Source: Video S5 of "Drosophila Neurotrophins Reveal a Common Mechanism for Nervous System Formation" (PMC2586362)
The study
The authors searched the fly genome for relatives of the vertebrate neurotrophins, secreted proteins that act on neurons. They removed candidate genes, including DNT1 (spz2) and DNT2 (spz5), or added them in excess, and examined the nervous system of embryos. They also filmed how adult mutants move.

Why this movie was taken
It is part of a set of locomotion films in which adult flies are tested on climbing over the rim of a Petri dish and walking along it. This one is of a double mutant, DNT1[41] DNT2[e03444]. DNT1[41] is a null allele made by homologous recombination; DNT2[e03444] was the only DNT2 mutant allele available. A wild-type fly is filmed separately (Video S1). Single view, camera mounted on a Leica MZ8 microscope, no fluorescent marker; the curved transparent structure is the dish rim. No fly is evident in the first and last frames. No clock or scale bar is visible; frame interval and playback speed are not given.

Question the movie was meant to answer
How does an adult fly of this genotype move at and along the rim?

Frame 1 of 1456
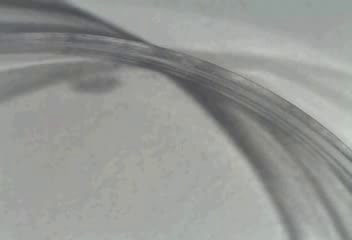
The system is the walking machinery of an adult fly lacking DNT1 and carrying a mutation in DNT2, two secreted Spätzle-family proteins proposed as relatives of the vertebrate neurotrophins. In flies generally, circuits in the ventral nerve cord drive leg motor neurons, whose glutamate release contracts the leg muscles. Sense organs in the legs report joint position and load, so that three legs usually support the body while the other three swing, and claws and adhesive pads grip the surface. The brain adds steering and the drive to climb.

Crossing a rim tests all of this: the fly must reach over an edge, find footholds, pull its body around and keep its balance on a narrow curved track. If these ligands help neurons survive or connect, as vertebrate neurotrophins do, their loss could leave gaps in the circuit that appear as poor coordination, slipping or falling. Movement alone would not show whether neurons, synapses, muscle or general health were at fault, and the DNT2 allele may keep some function.

For now, no behaviour can be scored: the rim is empty, with no recognizable body, legs or wings on it. The blurred dark patch just inside it could be a shadow or something out of focus, so I would not call it a fly.

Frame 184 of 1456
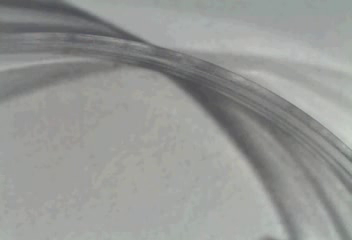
The double mutant can walk: it travels head first along the rim with its feet on the dish edge and its body hanging to the inner side, covering about eleven body lengths before leaving the view, with no fall. Progress is uneven. The fly enters briskly, nearly halts with several thin legs stretched to the plastic, gaining well under one body length, then walks on at its earlier pace. Claws or pads are probably gripping throughout. Enough leg motor neurons, neuromuscular synapses and sensory feedback must therefore work to hold and propel it. Missing these ligands has not abolished locomotion, though leg order cannot be read, and a short halt between walking bouts is also normal in flies.

Blurred patches accompany the fly, one ahead of it as it enters and one well behind it later. They are probably its shadows, so the patch in the first frame was most likely a shadow of this fly just before it came into view. The trailing shadow now lingers at the field's lower edge, hinting that the fly has slowed or paused out of view.

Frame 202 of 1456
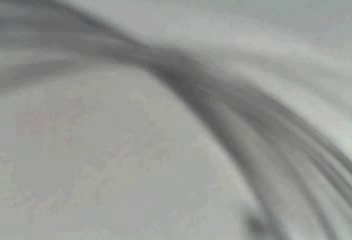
The double mutant shows no scorable steps in this interval. A dark patch close to the inner dish wall comes a little further into view, slowly at first. It is either the fly itself, out of focus, or its shadow. If it is the fly or tracks it closely, the animal has stayed nearby and may be creeping back or shifting its posture after its earlier walk. Part of the early displacement matches a slight drift of the dish edges. The larger final jump coincides with a shift of the whole dish image and loss of focus, so it is not evidence of a sudden step, slip or fall.

A pause would be hard to interpret even if confirmed. Wild-type flies also walk in bouts, with descending brain signals starting and stopping the leg circuits, so stopping alone would not point to a motor defect. My earlier suggestion that the fly slowed remains possible but is not strengthened, because no legs or body can be resolved.

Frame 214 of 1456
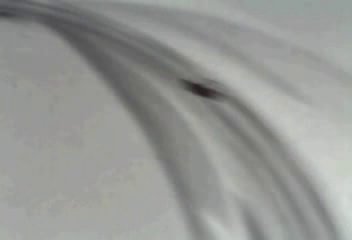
The double mutant is still holding onto the dish edge, its body lying roughly along the rim, but this interval shows no clear walking of its own. The fly comes back into view as the whole dish image shifts, probably because the dish or view was moved to follow it. Its streaked outline during that shift is motion blur, not a lunge or slip, and it then shortens to a compact body.

The patch inside the dish keeps a nearly constant offset from the fly once both are visible, which settles my last note's uncertainty: it was the shadow, with the fly just out of view. Before the fly reappears, the shadow's displacement roughly matches that of the dish, consistent with a pause or very little progress.

Holding on would need some leg muscle tone and foot adhesion, probably with load feedback helping to adjust posture. However, the legs are not resolved, so neither grip quality nor coordination can be judged, and a pause is not itself a defect.

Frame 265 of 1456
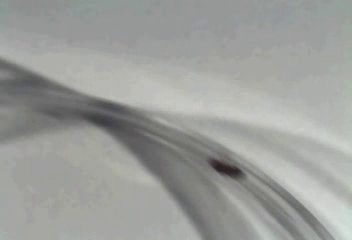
The double mutant now reverses its heading while holding the rim, then walks back the other way. Its head end first points along the rim one way, swings around on the inner side while the dark abdomen passes over toward the edge, and ends up leading in the opposite direction. The dish stays nearly still throughout, so this is the fly's own turn. Together the turn and the walk carry it a little under two body lengths, with several thin legs reaching to the edge and no fall visible.

In flies generally, tight turns need descending brain signals to make left and right legs step differently, while leg sensors keep support under the body. Enough of that steering probably works here. Without a matched wild-type count, I cannot say whether the reversal is ordinary exploration or poor persistence, and leg order is unresolved.

The later displacement comes mostly from the dish image shifting and blurring, so it reveals no further steps.

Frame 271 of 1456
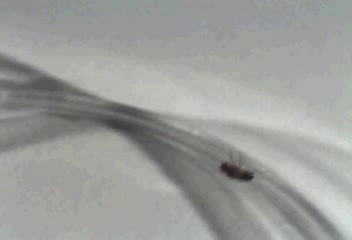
The double mutant resumes its walk in the new heading, head first, and by the end holds itself on longer, straighter legs. At first it keeps pace with the shifting dish, so it makes little progress of its own. It then advances roughly a third to half a body length along the rim while the dish moves the opposite way in the view, which hides part of that progress.

As the image sharpens, the legs reaching the edge look short and bent. Later at least two are nearly straight, another trails behind, and the body stands farther to the inner side. Extension of the leg joints, or the body's weight hanging from gripping feet, could produce this; in either case, muscle tone and foot adhesion are probably enough to support it. Flies also change leg angle during normal stance, so this posture alone does not indicate weakness. No slip or fall is visible, and stepping order remains unresolved.

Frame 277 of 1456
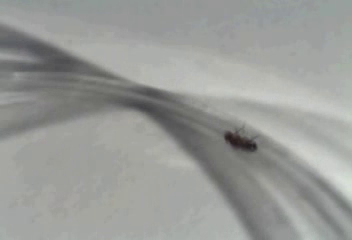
The double mutant takes at least part of a step cycle, moving head first along the rim. At first it mostly keeps pace with the shifting dish, its two clearest legs still straight and nearly parallel. It then gains roughly a third to half a body length relative to the dish. Those legs now tilt and appear to cross, one foot lying farther toward the abdomen, while a hind leg reaches back to the edge.

This is what a stance push would look like: gripping feet stay put while muscles at the leg base draw the body past them. The crossing probably reflects another leg swinging or bending, or overlap of left and right legs in this side view, so it is not evidence of tangling.

The straight-legged posture I described earlier was brief, which favours a phase of stepping over sagging or weakness. Propulsion and grip still work, with no visible slip or fall, but too few leg positions are resolved to test coordination.

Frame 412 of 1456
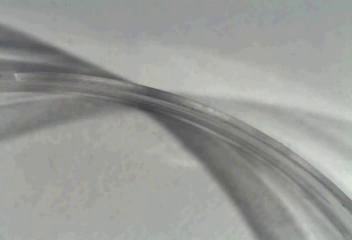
The double mutant passes from the inner to the outer side of the rim, but it rocks to and fro across the crest rather than crossing once. It covers a little over six body lengths head first while the dish stays still, then walks out of view. Its body starts on the inner side with the legs reaching to the edge, swings over abruptly by about half a body length and stands on the outer side on extended legs. It then sinks back onto the crest, seen from above with legs spread to either side, and almost stalls. Next it lifts to the outer side again, holds still briefly, and settles onto the crest as it walks off.

Crossing needs some legs to find new holds while others carry the body round, so the first swing could be an ordinary step over the edge. The repeated sinking and lifting suggests that support from left and right legs is not steadily matched, perhaps because leg load and position feedback corrects the body late. Deliberate probing for footholds on a narrow track is an alternative. No fall occurs, so propulsion and grip still work. Single feet are too blurred to show whether any slipped.

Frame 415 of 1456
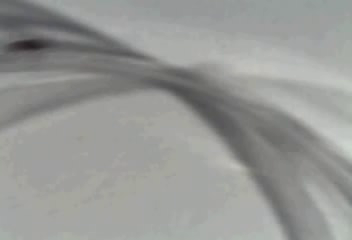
The double mutant is still on or very close to the rim after its crossing, but this interval shows no step that can be attributed to the fly. Its dark body reappears just beyond the outer side of the edge as the whole dish image shifts, probably because the dish or view was moved to follow it. The body's stretched, legless outline is motion blur, not a lunge or slip.

Its position fits my last note's reading that the body had passed to the outer side, and makes a fall just after it left view unlikely. The modest shift needed to bring it back suggests that it had not gone far, though whether it paused or kept walking is unclear. Staying there probably means that leg muscles and gripping feet still support the body after the change of side, but no foot contact is resolved, so coordination cannot be judged.

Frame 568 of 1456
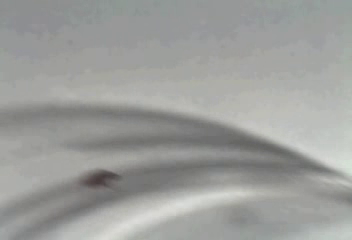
The double mutant sustains a brisk head-first walk in its earlier heading, covering close to eight body lengths along the rim while the dish stays nearly still. Its average pace is well above that of the crossing. The body keeps an almost constant distance from the edge on the outer side, front legs reaching down and a long hind leg trailing, as if pushing off late in stance. Repeated stepping like this needs leg motor circuits in the nerve cord to keep cycling, probably tuned by leg load sensors. The earlier rocking and stalling at the crest were therefore not caused by fatigue or a general loss of drive, and posture can be steady once the fly has settled on one side.

The fly slows just before it leaves view, and afterwards its shadow advances more slowly too. Its blurred return accompanies another dish shift, so no new step can be scored. A blurred oval beyond the dish keeps a nearly constant distance ahead of the walker and advances with it, so it is probably the fly's own shadow rather than a second animal. No fall is visible, but leg order is unresolved and a mild deficit remains possible.

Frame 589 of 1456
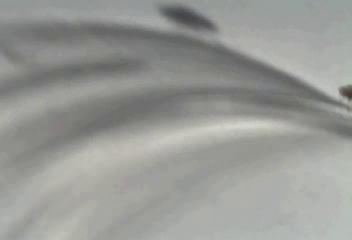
The double mutant mostly holds its place on the rim, with little walking of its own. The fly is carried several body lengths across the view and briefly out of it, but the dish shifts by nearly as much. By the end only part of its body is in view on the outer side, standing off from the edge on short leg-like projections. Any advance of its own is small and blurred by the shift. This fits the slowing suggested last time. Holding this stance probably relies on leg muscle tone and gripping feet rather than rhythmic stepping, and a pause is normal between walking bouts.

The blurred oval beyond the far wall sharpens enough to show thin leg-like projections, and it stays fixed relative to the dish. Because it travelled in step with the fly during the last run, it is best read as the fly's shadow with the shadows of its legs. Its stillness is then further evidence that the fly is standing. No fall is visible.

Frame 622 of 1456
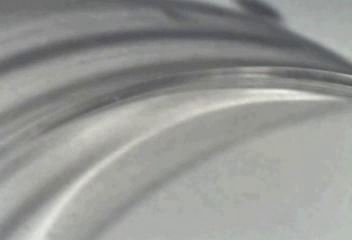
The double mutant probably makes a short advance while out of direct view. The near fly is first carried off as the dish image shifts, so its exit shows neither walking nor a fall. Its shadow on the far side then travels roughly one body length along the rim, farther than the dish image shifts over the same frames, so dish movement does not account for all of it. Parallax may inflate the distance, and part of the track is blurred.

If the shadow reports the fly faithfully, stepping has resumed after the stationary spell, as when descending signals restart the nerve-cord rhythm at the beginning of a normal walking bout. The direction matches the fly's earlier heading. No legs are resolved on the fly itself, so grip and coordination cannot be judged here.

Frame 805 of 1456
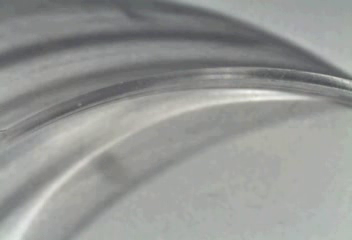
The double mutant walks head first along the outer side of the rim for about ten body lengths, but the walk is broken by what looks like a stumble. The fly enters low against the edge, rises onto nearly straight legs and halts. Its hind end then drops abruptly: the hind legs no longer prop it up, the abdomen comes down onto the rim, the head and thorax tip upward and the body shifts back by about a fifth of its length. It stays tilted like this briefly, pushes forward again on its front legs, and walks on at roughly six-tenths of its pace before the halt, now holding a steady distance from the edge.

Stance depends on hind-leg extensor tone, set by motor neurons in the nerve cord and adjusted by load sensors, so a lost foothold or a lapse in hind-leg support would both look like this. A deliberate lowering of the abdomen is also possible, as the feet are not resolved. The prompt recovery shows that forward stepping and grip remain. After the fly leaves view, its shadow advances at a similar pace, so it probably keeps walking.

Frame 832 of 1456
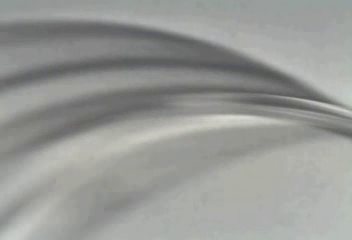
The double mutant probably carries on along the rim out of view, but more slowly. What looked like a trailing leg tip disappears early, and the shadow moves on in the same direction by about its own length or slightly more while the dish stays still. Its advance falls to roughly half its rate at the start of the interval, with brief hesitations but no clear stop. This fits stepping at a lower rate or with shorter strides, as descending signals vary the drive to the nerve-cord rhythm. The shadow also changes between compact and elongated, perhaps as the fly shifts posture or as the shadow crosses the curved wall, so it says nothing about leg coordination.

The later, larger displacement mostly matches a shift of the whole dish, and the shadow is then lost as the view shifts and blurs. No fly is resolved at the end, so its absence shows neither a fall nor a departure, and this short slowing is not evidence of a motor defect.

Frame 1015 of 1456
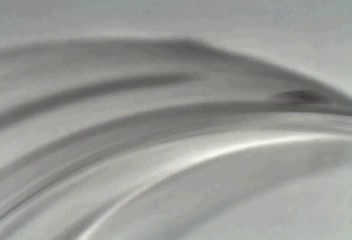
The double mutant sustains another brisk, head-first walk, covering more than nine body lengths on the outer side of the rim while the dish stays still. After coming back into view with a dish shift, the fly first stands nearly still on visible legs, then sets off. As it starts, the body dips close against the edge so that the legs are hidden, and within about two body lengths it is raised again on slender legs. From there it keeps a fairly steady height, front legs reaching down and a hind leg trailing. The fly stood clear of the edge just before the dip, so the viewing angle does not fully explain it; a brief flexion of the legs at the start of walking is more likely, and that need not be weakness. Nerve-cord stepping circuits and leg muscles probably still produce repeated, strong propulsion, with no fall visible.

The blurred oval beyond the dish again moves in step with the walker at a nearly constant distance, as its shadow would. The fly's blurred return at the end accompanies a dish shift, so no new step can be scored. Leg order remains untested.

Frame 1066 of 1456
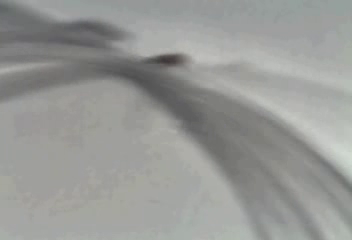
The double mutant leaves direct view as the dish shifts, and what can be followed is mainly its shadow beyond the outer side of the rim. The shadow lacks the fly's brown tint, lies some way ahead of where the fly was, and at the end appears together with the fly itself. It first stands oblique, with slender leg shadows beneath it, and hardly moves relative to the dish. With the dish still it then becomes compact and round, as a body seen end-on would, and lengthens again as it advances about one and a half body lengths, now opposite to the direction of the last walk.

The fly has therefore probably paused, turned on the rim and started back the other way. In flies generally such a turn needs descending signals to bias stepping on the two sides while load feedback keeps the body supported. The change of travel supports a reversal, but the head is not resolved when the fly reappears as a blurred body close to the outer edge. Posture and leg use cannot be judged from a shadow, and no fall is visible. The final large displacement accompanies another dish shift.

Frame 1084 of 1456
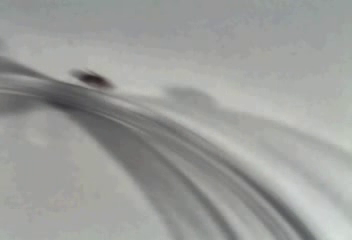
The double mutant creeps forward along the rim, then all but pauses, staying close to the outer edge. Once the blur clears and with the dish almost still, it gains roughly 0.4 body length, then only about 0.15. Its round outline lengthens as it goes, so it probably completes the reorientation noted last time. The darker end, probably the abdomen, trails the browner end, which suggests head-first walking, though the head is not resolved. Small advances like these need only brief activity from the nerve-cord stepping circuits, with leg muscles otherwise holding posture.

A thin projection rises from the back, and could be a wing edge or a lifted leg. It does not establish grooming or preparation for flight.

The fly's later displacement mostly follows a shift of the blurred dish. It ends slightly raised from the edge, perhaps on straighter legs, but changed viewing angle could do the same. No slip or fall is visible, and slow progress within a bout is not itself a motor defect.

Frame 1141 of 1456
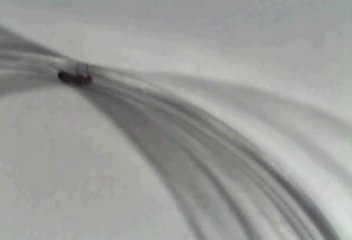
The double mutant crosses back over the rim, from the outer to the inner side. It first stands on several thin legs on the outer edge and creeps forward a little, then pitches head-down toward the edge and brings its body low onto the crest, legs spread to both sides. From there it drops to the inner side abruptly, by about half a body length, ending with two or more slender legs stretched back to the edge. The fly's shadow merges into the rim's shadow as this happens, so a change in dish position alone does not explain it. The browner end, probably the head, keeps pointing the same way, and net progress along the rim is small.

The crossing is therefore more of a sideways roll around the edge than a head-first walk. Some legs probably flex and re-place their feet while others hold, guided by touch and load feedback. The speed of the final drop also fits a brief loss of footing caught by the remaining legs; the feet are too blurred to decide. Afterwards the fly mostly keeps station, so grip and muscle tone still support it.

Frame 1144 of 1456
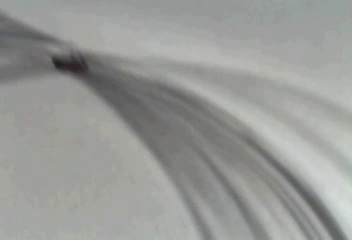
The double mutant holds its place on the inner side of the rim, with no step that can be attributed to it. Its body is displaced by about as much as the dish edges in this brief interval, so the fly is being carried with the dish or view. At least two slender legs still run, nearly parallel, from the browner front half of the body to the edge. Their slight new slant and thicker outline follow the direction of motion blur, so they do not show a leg swing or a slip.

The new footholds are bearing the fly's weight, probably through tonic leg motor neuron activity and foot adhesion. This says nothing about how the drop to this side came about, since a fly that slipped and caught itself would hang in the same way. The interval is too short to call this a true pause, and it adds nothing about coordination.

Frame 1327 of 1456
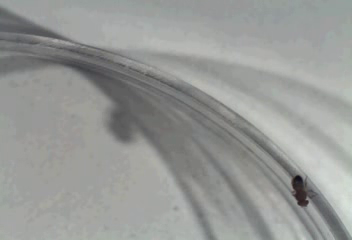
The double mutant rocks across the rim again before walking on, then stops, pivots and backs up slightly. Once the dish steadies, its body rises abruptly from the inner side onto the crest, slides back inside, climbs to the crest a second time and returns inside, all within about two and a half body lengths of forward travel. After that it stays inside with legs reaching to the edge. The whole walk covers about eight and a half body lengths head first, at an average pace roughly two-thirds of its best outer-side runs. Nerve-cord stepping circuits thus keep cycling, but the height of the body over the edge is poorly held at first. Mismatched support by left and right legs, late load feedback or repeated attempts to choose a side could all cause this.

The fly then holds still, its head swings inward away from the rim's line, and it retreats by about a third of a body length. The dish is still and the shadow makes the same small return, so this is the fly's own movement. Descending signals probably replace forward stepping with unequal left-right and then backward steps. The now distinct head confirms that the browner end leads. No fall is visible, step order is unresolved, and one brief retreat is not evidence of incoordination.

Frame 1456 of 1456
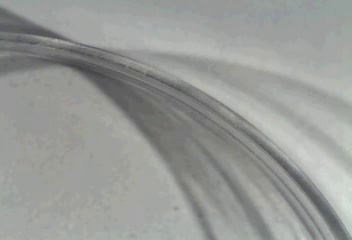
The double mutant makes one more turn, lurches down the inner side, hangs still, and then leaves the rim in an instant. Its body swings by about 50 degrees almost on the spot, so that the head comes onto the crest and the abdomen lies over the inner side. The shadow turns with it while the dish stays still, so this is an active pivot, probably from unequal left-right stepping. After a short hold the body shifts abruptly inward by nearly half a body length and hangs from several stretched legs, as after a lost foothold or a deliberate shift of grip.

It hangs there without moving and then, between frames only three apart, both fly and shadow are gone, and neither returns. The fly was more than a body length from the edge of the view, too far for its walking pace. A jump or take-off is the best reading. In flies generally, the giant fibre circuit drives a leg muscle for escape jumps [PMC6325540]. A fall that carried the fly straight out of view cannot be excluded, but nothing lands on the visible part of the dish, and no wings are resolved.

Overall, this genotype retains walking, turning, grip and probably jumping. What looks unsteady is the control of the body over the rim: repeated rocking across the crest, one drop of the hind end and this last lurch.

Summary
A walking fly relies on nerve-cord circuits to drive leg motor neurons and muscles, on leg sensors to report load and position, and on descending brain signals to start, stop and steer. No clock is given, so times are frame numbers. The double mutant walked about eleven body lengths along the inner side (1–184), with a near-halt, and reversed its heading by 265. Between 277 and 412 it passed to the outer side, rocking back onto the crest and out again. Outer-side walks of about eight to ten body lengths followed (415–568, 622–805, 832–1015); in the second, its hind end dropped onto the rim before it went on more slowly. It probably reversed again by 1066, followed by its shadow, and dropped abruptly to the inner side between 1084 and 1141. It then rocked up to the crest twice before walking on, pivoted and backed up by 1327. After a last pivot and an inward lurch it vanished between frames 1363 and 1366. I saw no fall. The moving oval beyond the dish was its shadow, so there is no evidence of a second fly, although identity across exits from view is not proven.

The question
An adult of this genotype can walk head first along the rim for six to eleven body lengths at a time (1–184, 277–412, 415–568, 622–805, 832–1015, 1144–1327), turn round (202–265, probably 1015–1066), cross the rim both ways and hold on while still. Its movement is nevertheless unsteady: the body rocks over the crest (277–412, 1144–1327), drops suddenly to one side (1084–1141, 1327–1456) and once loses height at the rear (622–805). The wild-type fly of Video S1 crossed the view in one smooth inner-side walk, changing its distance from the edge only gradually. It covered about 0.16 body length per frame, against about 0.07–0.13 in this mutant's walks. That comparison rests on one wild-type pass and assumes equal playback speed, so slower walking is suggestive only. In Video S3, of the same genotype, a fly lost the rim and landed on the dish floor, which supports poor rim control. Basic stepping, grip and steering are spared here. The movie cannot separate the two genes or tell neural from muscular causes. In DNT1 DNT2 double-mutant larvae, motor terminals have more boutons but fewer active zones, with normal evoked potentials, and losing these genes increases neuron death in the central nervous system [PMC3790821]. Normal evoked transmission would fit strong propulsion with faulty control, but this is an inference across life stages.

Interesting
The fly rocked across the crest and back (277–412, 1144–1327), yet kept a steady height during outer-side runs (415–568). Balance may fail mainly when legs on the two sides must grip opposite faces of the rim. I am fairly sure of the rocking, unsure of its cause. High-speed filming from two angles, scoring footholds in mutants, rescued flies and wild type, would test this.

The hind end dropped onto the rim and the fly then walked at about six-tenths of its earlier pace (622–805). A missed foothold or a lapse in hind-leg support is likely; a deliberate lowering of the abdomen is possible. Counting such drops in many flies of each genotype would show whether they belong to the mutation.

The fly and its shadow disappeared within three frames of hanging still (1363–1366). A jump is likely. No wings are resolved, but none extend visibly past the abdomen in the wild-type film either, so this need not be a mutant trait; the wings may be folded or clipped. Wing inspection, faster filming and giant-fibre recordings would test this.

